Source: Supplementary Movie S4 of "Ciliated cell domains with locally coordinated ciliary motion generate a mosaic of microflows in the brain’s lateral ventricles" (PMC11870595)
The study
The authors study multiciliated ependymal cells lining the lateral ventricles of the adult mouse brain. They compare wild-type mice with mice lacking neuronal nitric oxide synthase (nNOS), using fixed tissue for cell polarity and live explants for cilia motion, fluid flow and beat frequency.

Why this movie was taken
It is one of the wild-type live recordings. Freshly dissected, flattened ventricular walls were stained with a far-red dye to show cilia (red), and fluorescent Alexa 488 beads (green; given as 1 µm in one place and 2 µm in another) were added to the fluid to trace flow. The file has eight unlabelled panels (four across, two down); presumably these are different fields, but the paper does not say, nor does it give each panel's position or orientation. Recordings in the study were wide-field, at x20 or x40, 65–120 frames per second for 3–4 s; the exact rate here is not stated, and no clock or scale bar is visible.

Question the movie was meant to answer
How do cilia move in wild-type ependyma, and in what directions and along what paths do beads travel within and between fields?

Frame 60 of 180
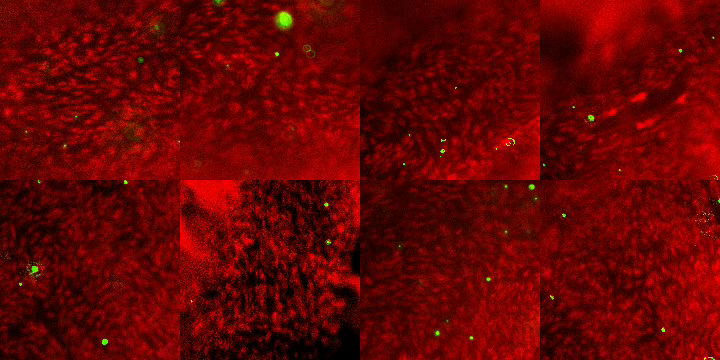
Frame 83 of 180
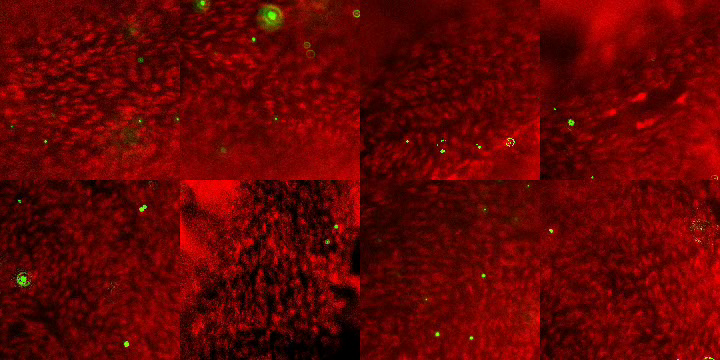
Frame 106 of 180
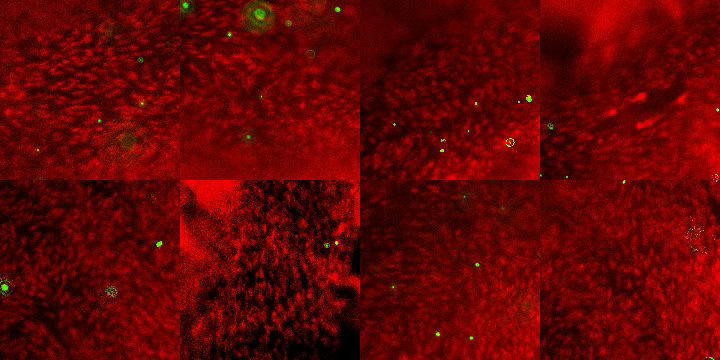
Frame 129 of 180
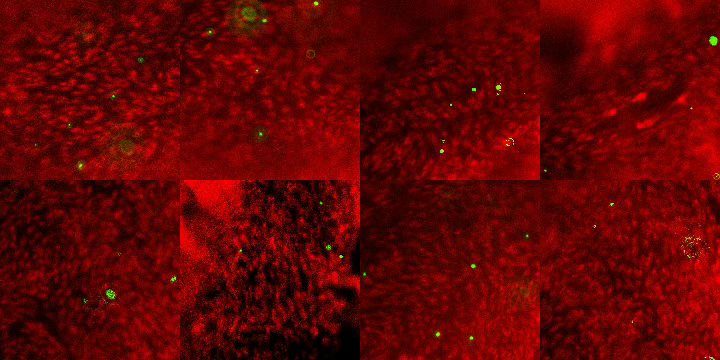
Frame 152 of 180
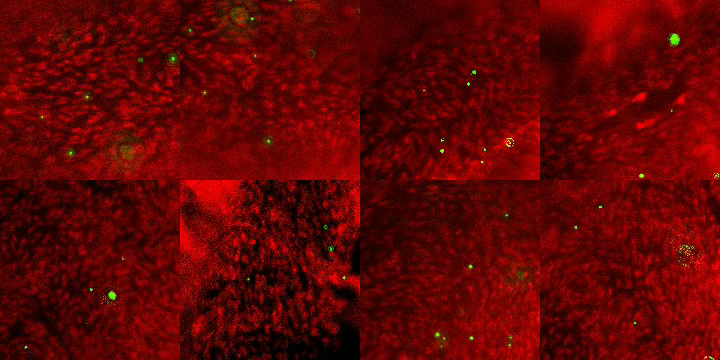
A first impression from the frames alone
Two neighbouring beads, one held and one travelling, step forward and pause together. Seen: the two beads jump forward together at about 93-98, 113-118 and 129-133. Both hold or slip slightly back at about 87-93 and 123-128. The far-side bead and the bead entering above keep advancing during 123-128, so explant or stage jitter does not explain the shared pause. The notes treated each bead's rocking separately. Inference: tufts under this patch may beat in phase over more than one bead spacing, or one tuft may move both beads. Beads report fluid displacement directly, so paired beads could measure how far beat coordination extends. Positions are read by eye from sparse sampled frames, and not every interval matches (103-108 moves mainly the travelling bead).

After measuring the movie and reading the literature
Two beads nudged in step, perhaps by chance
On a strip of mouse brain lining, one trapped bead and one passing bead were nudged forward at nearly the same moment for about five ciliary beats, but only 1 of 23 other close bead pairs matched as well, so coincidence is as good an explanation as neighbouring tufts beating together.

The decisive test first: once allowance is made for picking the most synchronous stretch, the agreement between these two beads is not significant (p = 0.07-0.08), and it does not recur as a rule in other close pairs (1 of 23). Which cilia push which bead could not be shown.

Cilia on brain ependyma beat rhythmically and jostle beads lying among or just above them. The first reader saw a held and a passing bead step and pause together and suggested that neighbouring tufts beat in phase.

The steps are there. Both beads move forward in 93-98, 113-118 and 129-133, and both slip back in 123-128 while two other beads advance. Three other intervals disagree, and the far bead also steps in 129-133. At full rate the forward kicks come at 84, 96, 108, 117, 131 for the held bead and 84, 94, 106, 119, 132 for the traveller. The dye flickers every 11-13 frames here, so the coarse steps reflect successive strokes. Matching is absent before and after the run, and phase drifts by about 100 degrees near frame 110.

Tissue shift is small and does not carry the beads. The file's key frames recur every 12 frames, exactly the beat period, but other beads and the dye ignore that clock.

Is timing shared between tufts? The evidence is mixed. For: single-window locking would be uncommon by chance (p = 0.024), the 65-180 correlation has p = 0.02, only 7 of 210 other pairs score as high, and the two distant beads are not in phase with this pair, which argues against a field-wide cause. Against: in the eight main fields and two other movies near pairs match no better than far ones, although an injected common rhythm was recovered; and dye phase agreement is nearly gone by 6 pixels, with a weak opposite-phase echo along the flow, perhaps the two ends of one swinging tuft (inference). Close pairs are few, so a special site cannot be ruled out.

I favour two separately kicked beads whose similar rhythms were briefly aligned (about 55%), then brief genuine local sharing (about 30%). The source paper describes coordinated domains qualitatively and times no beads. Local-only synchrony, fading by 20-30 um, is published for zebrafish nose and brain (PMC9940908); the most this pair could add is one mouse example. Many close bead pairs, recorded longer at a stated frame rate, would settle it.

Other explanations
1. Brief real sharing of beat timing by one tuft or two adjacent tufts, about 30%. For: 5 of 5 beats matched within 2 frames; near one cell width; C and D do not share it. Against: short dye coherence; weak antiphase (0.15 at 10 px along flow); no dye patch stands out as driver, near-bead coherence 0.53-0.56 for A and 0.41-0.42 for B versus 0.50-0.53 far away (low power with 4-5 beats); 22 of 23 close pairs elsewhere do not reach it.
2. One bead moving the other by contact or fluid, about 12%. For: matching is limited to the time they are within about 20 px. Against: near closest approach (7-9 px, frames 110-114) the phase is 86-111 deg, not zero.
3. Jitter, focus or codec, about 3%. Against; C and D advance during the 123-128 pause. Whole-panel pseudo-shift does correlate, but negatively.

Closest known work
PMC9940908 (passages opened) is nearest: zebrafish nose and adult brain tela choroida, cilia synchronised only locally, coherence falling at about 20 um (nose) and 30 um (brain). Same: local sharing of beat phase. Different: fish, pixel signals. Left as new: only the tissue (mouse lateral ventricle) and the paired-bead readout, in one pair and not significant after selection.
PMC5510807 (passages opened): human nasal cilia, micro-bead speed and metachronal wavelength; no bead-to-bead phase in the passages read.
PMC11870595 (source, passages opened): coordinated domains, no phase.
PMC10442439 and PMC8008965 (search entries only): not opened.

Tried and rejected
Jitter: measured, with a 1-px control recovered as 0.91-0.99; rejected. Codec key frames every 12 frames: folded velocities of 51 other-panel, 38 media-3 and 26 media-5 tracks and dye phase show no consistent lock; rejected. Dye driver map under each bead: nothing above background, low power. The a check window comparison (0 of 81 close windows reach the A-B value; about 1% of farther ones) used overlapping windows and did not exclude this pair's own field, so it is replaced by the pair-level count and selection-corrected scan of a check. First registration failed on a library argument, redone in a check. First pair pooling included near-stationary beads, redone in a check.

